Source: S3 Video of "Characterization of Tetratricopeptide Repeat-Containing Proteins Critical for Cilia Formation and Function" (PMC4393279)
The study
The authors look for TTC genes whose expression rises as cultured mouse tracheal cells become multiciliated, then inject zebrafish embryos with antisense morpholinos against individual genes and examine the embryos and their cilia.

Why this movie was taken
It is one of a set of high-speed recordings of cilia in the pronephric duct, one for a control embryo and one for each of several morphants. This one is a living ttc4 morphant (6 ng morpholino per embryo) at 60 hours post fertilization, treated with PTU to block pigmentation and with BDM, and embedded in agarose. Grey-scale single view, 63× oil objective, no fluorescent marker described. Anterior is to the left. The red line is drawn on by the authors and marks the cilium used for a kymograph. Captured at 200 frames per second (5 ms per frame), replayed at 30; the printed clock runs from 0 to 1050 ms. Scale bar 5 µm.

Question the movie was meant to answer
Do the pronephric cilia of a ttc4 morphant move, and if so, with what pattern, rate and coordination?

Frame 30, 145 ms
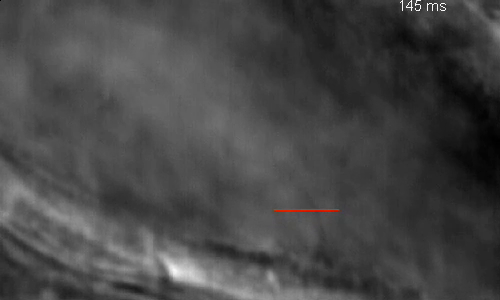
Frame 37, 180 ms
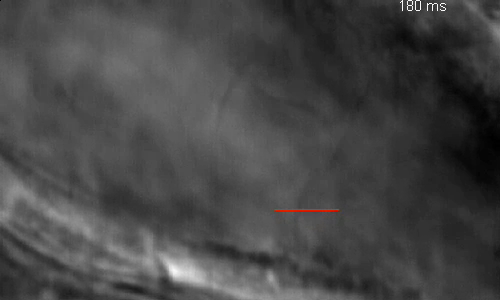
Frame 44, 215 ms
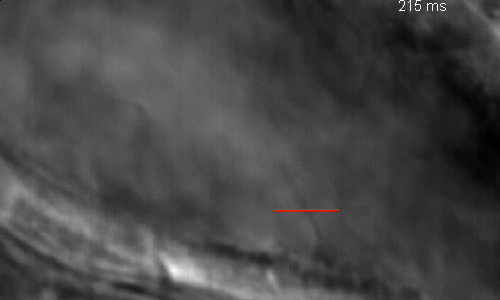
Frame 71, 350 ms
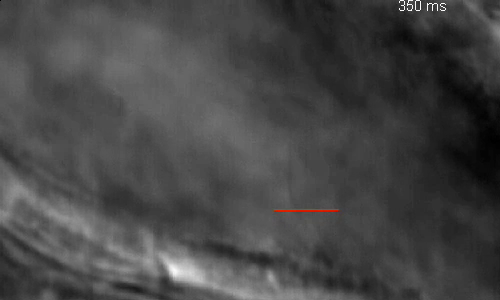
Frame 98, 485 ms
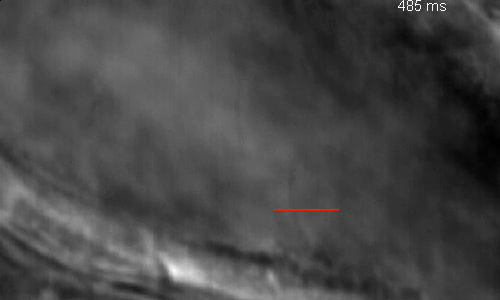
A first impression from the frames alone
Adjacent cilia differ in rate by about half again. Seen: an oblique shaft appears about every 50 ms near 225, 270 and 320 ms, and is again visible near 90, 570, 660, 900 and 990 ms, all consistent with a cycle near 48 ms. The marked cilium takes about 74 ms. Established knowledge: cilia this close in the same fluid often synchronise. Inference: either the two axonemes differ strongly in intrinsic rate or coupling is too weak here. The spread from 9 to 21 Hz in one field could reflect uneven motor content, length or knockdown between cells.

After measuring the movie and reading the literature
Neighbouring cilia beat at unrelated, different rates
In one zebrafish kidney duct with lowered ttc4, two cilia whose ends come within a few micrometres in the image beat at 13.5 and 20.9 times a second without settling on a common rate, which fits the paper's own statement that beating is no longer synchronised and its scattered rate plot.

What cannot be tested comes first: cell borders, depth, each cilium's own rate in isolation, and dynein or knockdown per cilium are not in this movie. The count is one pair in one embryo.

Within that limit the first reader's observation is right. The marked cilium rises from the lower wall and swings at 13.5 beats per second. An oblique shaft to its right darkens about every 48 ms, at 20.9 per second. The difference holds in both halves of the movie. With the still background removed, the two stand side by side. Their nearest measured approach is 2.2 um, but the median gap is 6.1 um, so they are neighbours across the lumen rather than touching.

The obvious tricks of the image fail. A cilium crossing the focal plane twice per beat would leave a trace at half the rate, and there is none. The duct wall trembles at 10.4 per second, close to half the shaft's rate, but has no power at 20.85, and lines shifted off the shaft lose the signal.

The bend travels down the shaft in 20 of 21 cycles and up the marked cilium in 13 of 14. If bends run from base to tip, as is usual, the two are rooted on opposite sides and belong to different cells. That is inference.

They do not lock one to one; the shaft gains seven beats in a second. Volvox flagella coupled only by fluid lock when their rates differ by up to about a tenth, whereas here the gap is 43% of the mean. The first reader's either-or is therefore not a true choice: a large difference makes ordinary coupling insufficient. A spell near a 3:2 ratio is marginal and does not survive allowance for the four ratios tried.

Five shafts in the field beat at 9.0, 12.1, 13.6, 14.2 and 20.9 per second, two of them only 5% apart. The control field is tight, 35 to 38; the ttc25 field runs from 24 to 37 with stops. The other three movies could not be scored.

The paper already says morphant cilia are no longer synchronised and plots ttc4 rates from zero to nearly 30. This pair lies inside that cloud. Control points pooled over embryos also span about 1.5-fold, which counts against reading much into one pair. Many ttc4 embryos at the dose used look unwell, and the knockdown figure shows whole embryos only. Uneven motor content, length or knockdown remains an untested guess, though uneven motility is known from other zebrafish cilia-gene defects.

Verdict: real, and essentially in the paper.

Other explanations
1. Same cilium or its outer half: excluded by side-by-side frames, different rates and opposite travel. Under 2%.
2. One slow cilium crossing focus twice per cycle: no 10.4 Hz component, same travel direction in 20 of 21 cycles. About 3%.
3. Tissue vibration or compression: wall moves at 10.4 Hz without 20.85 Hz power; shifted lines lack the signal. Under 2%.
4. Equal own rates, one cilium slowed by drag, contact or lumen shape: not excluded. About 12%. Cysts occur in 18.3% of ttc4 morphants, but whether this embryo had one is not stated.
5. Ordinary variation between cilia: not excluded for a single pair. Control points in Fig 4F span about 33-50 Hz, though pooled over four embryos; the one control field spans 1.08-fold. Computed SD is 10% of the mean in controls and 48% in ttc4, zeros included.
6. General ill health of the embryo: at the 6 ng dose used, many ttc4 embryos look severely malformed at 72 hpf, so the scatter need not be specific to ttc4. Not excluded; this concerns the cause, not the observation. BDM is in the shared protocol.
7. A 3:2 lock: index 0.68 against surrogate 95% limit 0.64 (p=0.03, one of four ratios tried), holds to about 0.73 s, then slips over one turn. Not significant after allowing for four tests. About 5%.

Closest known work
Nearest: PMC4393279 (source, opened in passages). Same movie; desynchrony and rate scatter reported. Left as new: the rates of one named pair and their opposite bend travel.
PMC3771994 (opened in passages): bbs1 and nphp7.2 morphants have reduced, abnormal pronephric beating, with arrows to single impaired cilia; no pairwise rates in the passages read.
PMC6008050 (opened in passages): some zebrafish PIH mutants mix rotating, irregular and immotile cilia in Kupffer's vesicle; same kind of unevenness, other organ.
PMC4113993 (opened in passages): fluid-coupled Volvox flagella lock with up to 10% mismatch and drift when far apart; other organism.
PMC3973360 (opened in passages): the two Chlamydomonas flagella differ 30-40% in own rate; they share a cell and usually lock.
PMC9940908 (seen in search only): local synchrony in zebrafish nose.

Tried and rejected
Half-rate test for double crossing: no subharmonic. Shifted lines and wall motion: signal is local to the shaft. 1:1, 2:1 and 4:3 locking: none. 3:2 locking: marginal, not kept. Shaft rate against the marked cilium's phase: 20.8-20.93 Hz in six bins, but the filter smooths fast changes, so weak. My earlier by-eye gap of 1.5-2 um: replaced by the measured minimum 2.2 and median 6.1 um. The 24.4 Hz patch as top of the range: dropped. Skipped beat near 700 ms: counted as a cycle of low amplitude.

